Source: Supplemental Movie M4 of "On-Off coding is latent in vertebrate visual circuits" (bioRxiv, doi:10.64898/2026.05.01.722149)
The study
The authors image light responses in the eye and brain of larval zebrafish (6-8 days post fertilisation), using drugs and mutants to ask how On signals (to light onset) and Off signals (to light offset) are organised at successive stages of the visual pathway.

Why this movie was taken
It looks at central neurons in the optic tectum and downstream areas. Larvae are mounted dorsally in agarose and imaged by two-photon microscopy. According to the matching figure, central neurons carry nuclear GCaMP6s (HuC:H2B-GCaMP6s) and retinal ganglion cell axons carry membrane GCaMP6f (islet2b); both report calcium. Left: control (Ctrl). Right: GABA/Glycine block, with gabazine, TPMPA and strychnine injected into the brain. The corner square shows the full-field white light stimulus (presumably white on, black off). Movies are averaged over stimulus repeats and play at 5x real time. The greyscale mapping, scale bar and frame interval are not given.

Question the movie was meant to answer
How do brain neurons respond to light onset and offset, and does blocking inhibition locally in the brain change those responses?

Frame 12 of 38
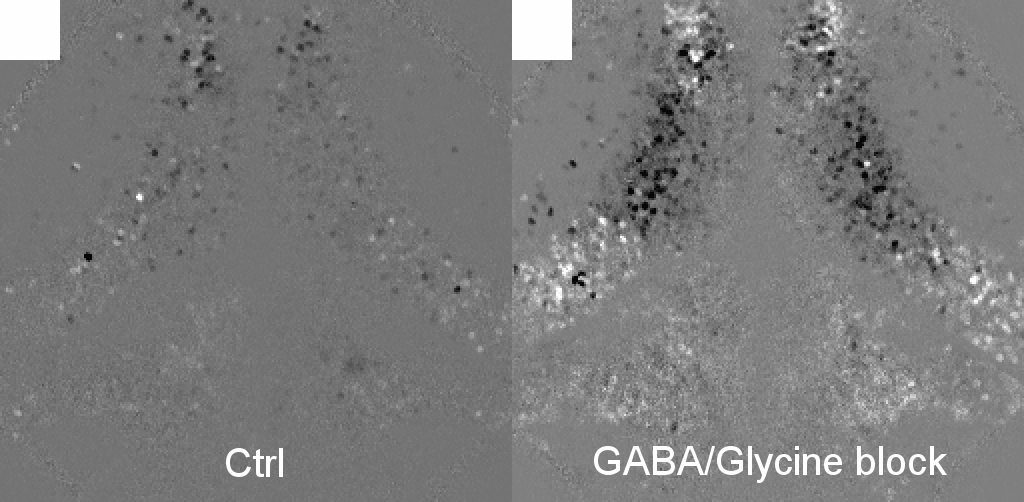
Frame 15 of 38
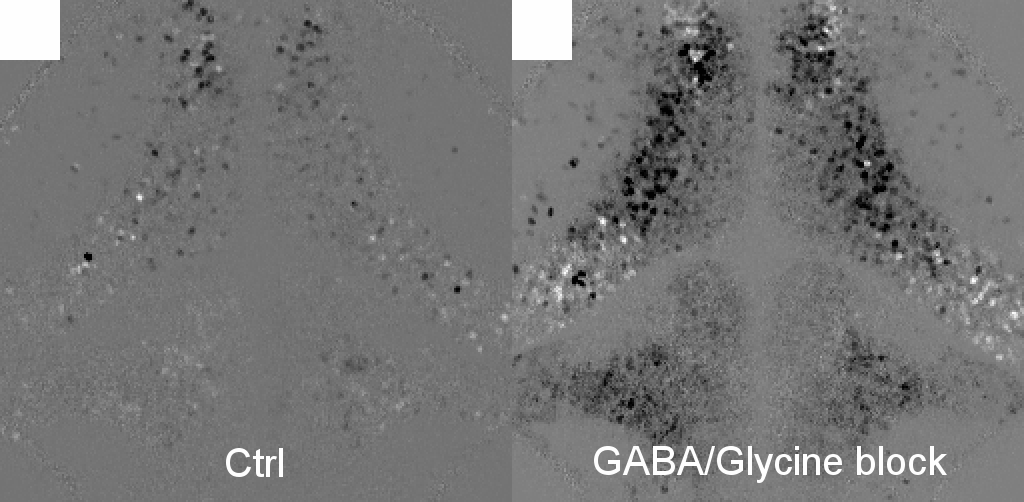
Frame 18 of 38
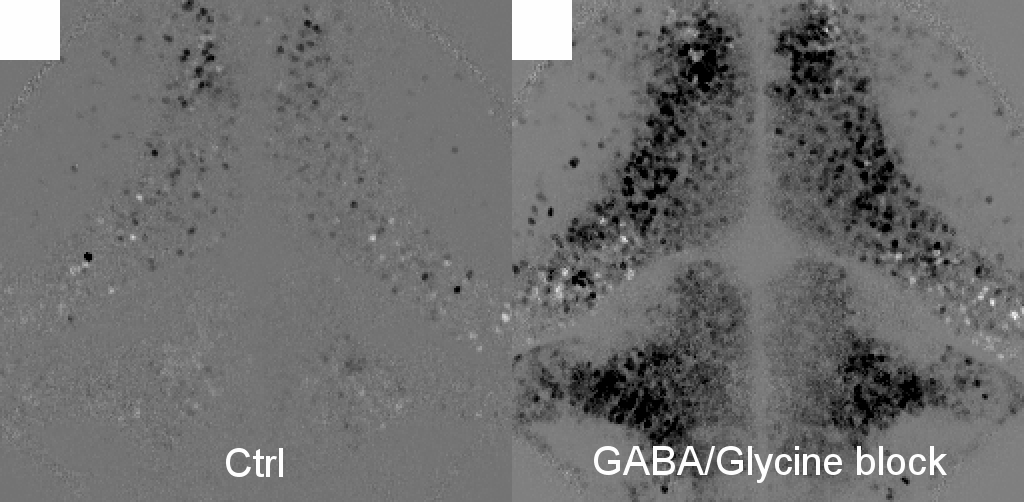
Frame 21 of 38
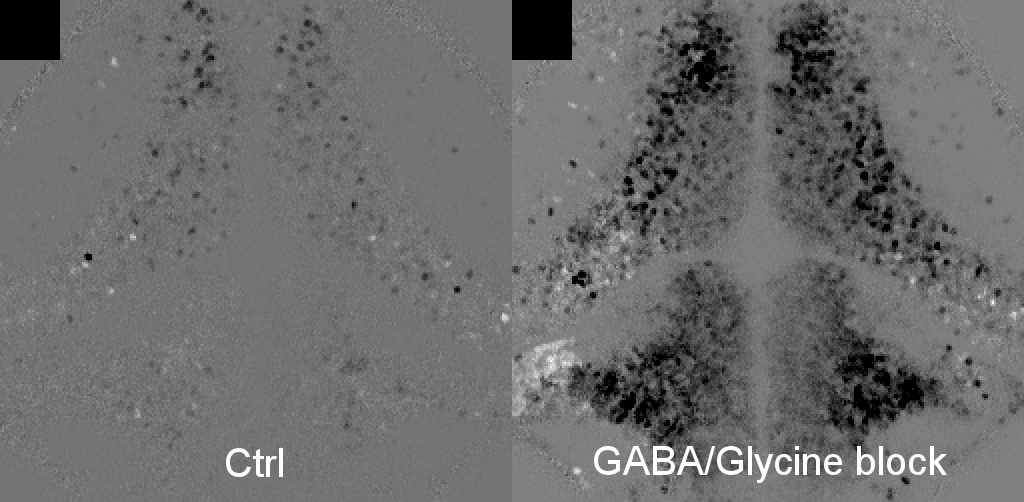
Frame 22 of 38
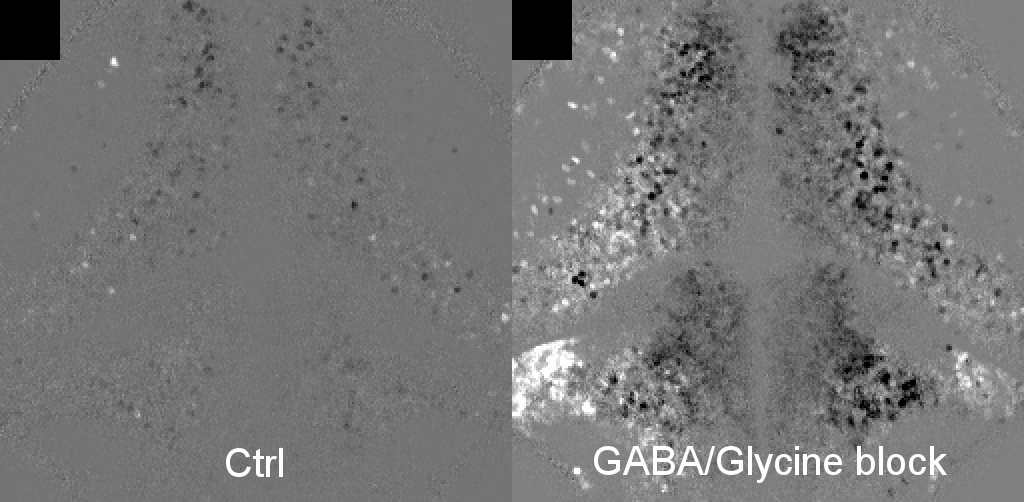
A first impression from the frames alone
A small hindbrain node keeps an Off bias inside a burst that answers both polarities, and may be the same place as the control Off patch. Frames: under block, both clusters contain some of the first hindbrain cells to fall below reference in light (about 11-14) and are among the last raised in darkness (28-33), while the surrounding lateral hindbrain empties early after both transitions. In control, a right-side patch at about the same panel position dips in light (9-20) and rises in darkness (29-36). Inference: the hindbrain may not simply pool On and Off; a paired Off-biased node could be active with inhibition intact and still detectable without it. The notes treated these clusters as slow to terminate and did not link them to the control patch. Matching positions across panels assumes the two fields are aligned, which is not stated.

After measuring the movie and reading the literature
Hindbrain sides follow light in opposite phase
In the one untreated recording shown, patches on one side of the anterior hindbrain are brighter in light and those on the other side brighter in darkness, while in the inhibition-block recording both sides flare together at every light change, so the reported paired Off node is not supported and a known hindbrain oscillator is a possible but untested cause.

The first reader proposed that a small paired hindbrain node prefers darkness, with inhibition intact and without it. The decisive tests, single trials, more fish and atlas depth, cannot be run on this movie: it holds one averaged cycle from one field per condition. The only other brain field, Fig S4B, shows no clear lateral patch.

The control patch is real. On the right it sinks for most of the light period and stays raised in darkness, with no clipped pixels. Its left counterpart does the reverse. The chosen patches are 178 degrees apart at the stimulus period, but they were picked from the map. A blind mirrored-block count gives opposite sign in 13 of 18 hindbrain pairs, against 2 of 51 in the tectum. Five pairs disagree, the whole-hindbrain mirror correlation is about zero, and fast changes are barely opposed (r = -0.2). So control shows regional left-right opposition, not a paired Off node. The tectum is in step (r = 0.99), which argues against tilt; movement was not measured successfully.

The drug clusters are visible as the last bright cells after light offset, but in 2 of 2 nodes On and Off peaks are equal, including unsaturated pixels. Off activity falls under 2 frames later than On, much as in the adjoining medial hindbrain; the lateral zone is clipped and falls earlier after Off. After registration, 1 of 2 nodes lands on a control Off patch; the other lands on near-neutral tissue.

A candidate cause is known biology. Wolf and colleagues reported an antiphase hindbrain oscillator that symmetric light-on/light-off cycles of 20-40 s entrain one-to-one. Here the cycle is about 20 s, judged from a scale bar, and Methods average 5 trials. Entrainment, or a near-20-s rhythm left over after averaging, would paint one side On and the other Off. This is inference: the plane is unregistered, the authors' cartoon labels cerebellum, and cerebellar On and Off cells exist.

The paper reports that brain block makes nearly all neurons On-Off. It pools cells without region or side, and its two-second maps largely hide the sustained opposition.

What would be new is that the two sides burst in step under block (r = 0.99). That fits lost reciprocal inhibition, which is untested. The left-right difference did not shrink in grey levels, so a large common burst may mask it. Single trials from both sides before and after injection would settle it.

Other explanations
1. Paired Off-biased node with and without inhibition (first reader). For: right-hand sites match after registration; Off falls slightly later in 2 of 2 nodes. Against: left control homologue is On and the left node site near neutral (1 of 2 sites match); On/Off peaks equal; delay shared with medial hindbrain. 0.07.
2. Unsynchronised slow alternation surviving an average of few trials, since its natural period is near 20 s. For: only 5 trials in Methods. Against: the right patch rises promptly at light offset. Cannot be separated from entrainment without single trials; about 0.15, counted inside the oscillator reading.
3. Fixed luminance-tuned On and Off cerebellar or hindbrain cells, unevenly distributed by chance, tilt or unequal light. For: cerebellar granule cells include sustained On and Off types; cartoon labels cerebellum; 5 of 18 block pairs share sign. Against: tectum is symmetric in sign and timing, and column and patch on each side agree. 0.33.
4. Movement or focus artefact. Against: soma-scale territories without bipolar edges by eye and a symmetric tectum. Not measured: my shift estimate failed. 0.1.
5. Display clipping in the lateral drug zone makes the node look distinct. It contributes to the drug appearance but cannot explain control, where nothing clips.

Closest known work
NEAREST: PMC5608914 (passages opened), Wolf 2017: self-oscillating left-right hindbrain population, mean period about 20 s during 10 s flashes, one-to-one entrainment to symmetric light-on/light-off with periods of 20-40 s, model with reciprocal inhibition. Same: stimulus form and period, antiphase sides. Differs: location here unregistered, no single trials; no inhibition block in the passages read. Left as new, if real: only the in-phase bursts of the two sides under inhibition block.
PMC4841782 (passages opened), Dunn 2016: ARTR medial glutamatergic and lateral GABAergic clusters, suggestive mutual inhibition. Same: medial and lateral same-side territories are a possible match. Differs: spontaneous turning, ablation.
PMC10171858 (passages opened), Wolf 2023: ARTR model with visual drive and negative contralateral coupling. Differs: no drug in the passages read.
PMC11255392 (passages opened): sustained On and Off granule cells in larval cerebellum. Same: possible tissue. Differs: no left-right opposition in the passages read.
PMC12963418 (passages opened): anterior hindbrain as multifeature integrator; luminance increase and decrease detectors mostly in tectum.
PMC7694941 (passages opened): colour responses outside the main visual areas, including cerebellum; On and Off not separable.

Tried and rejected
Other movies as replicates: retina only. First registration script failed. Phase-correlation motion check gave implausible 91-pixel jumps and was discarded; no valid motion measurement exists. Whole-hindbrain mirror correlation in control was about zero, so the opposition is regional. Off amplitude bias in the nodes was not found. Left-right difference under drug was not smaller in grey levels. Searches for inhibition block plus visual response or alternation gave nothing direct.

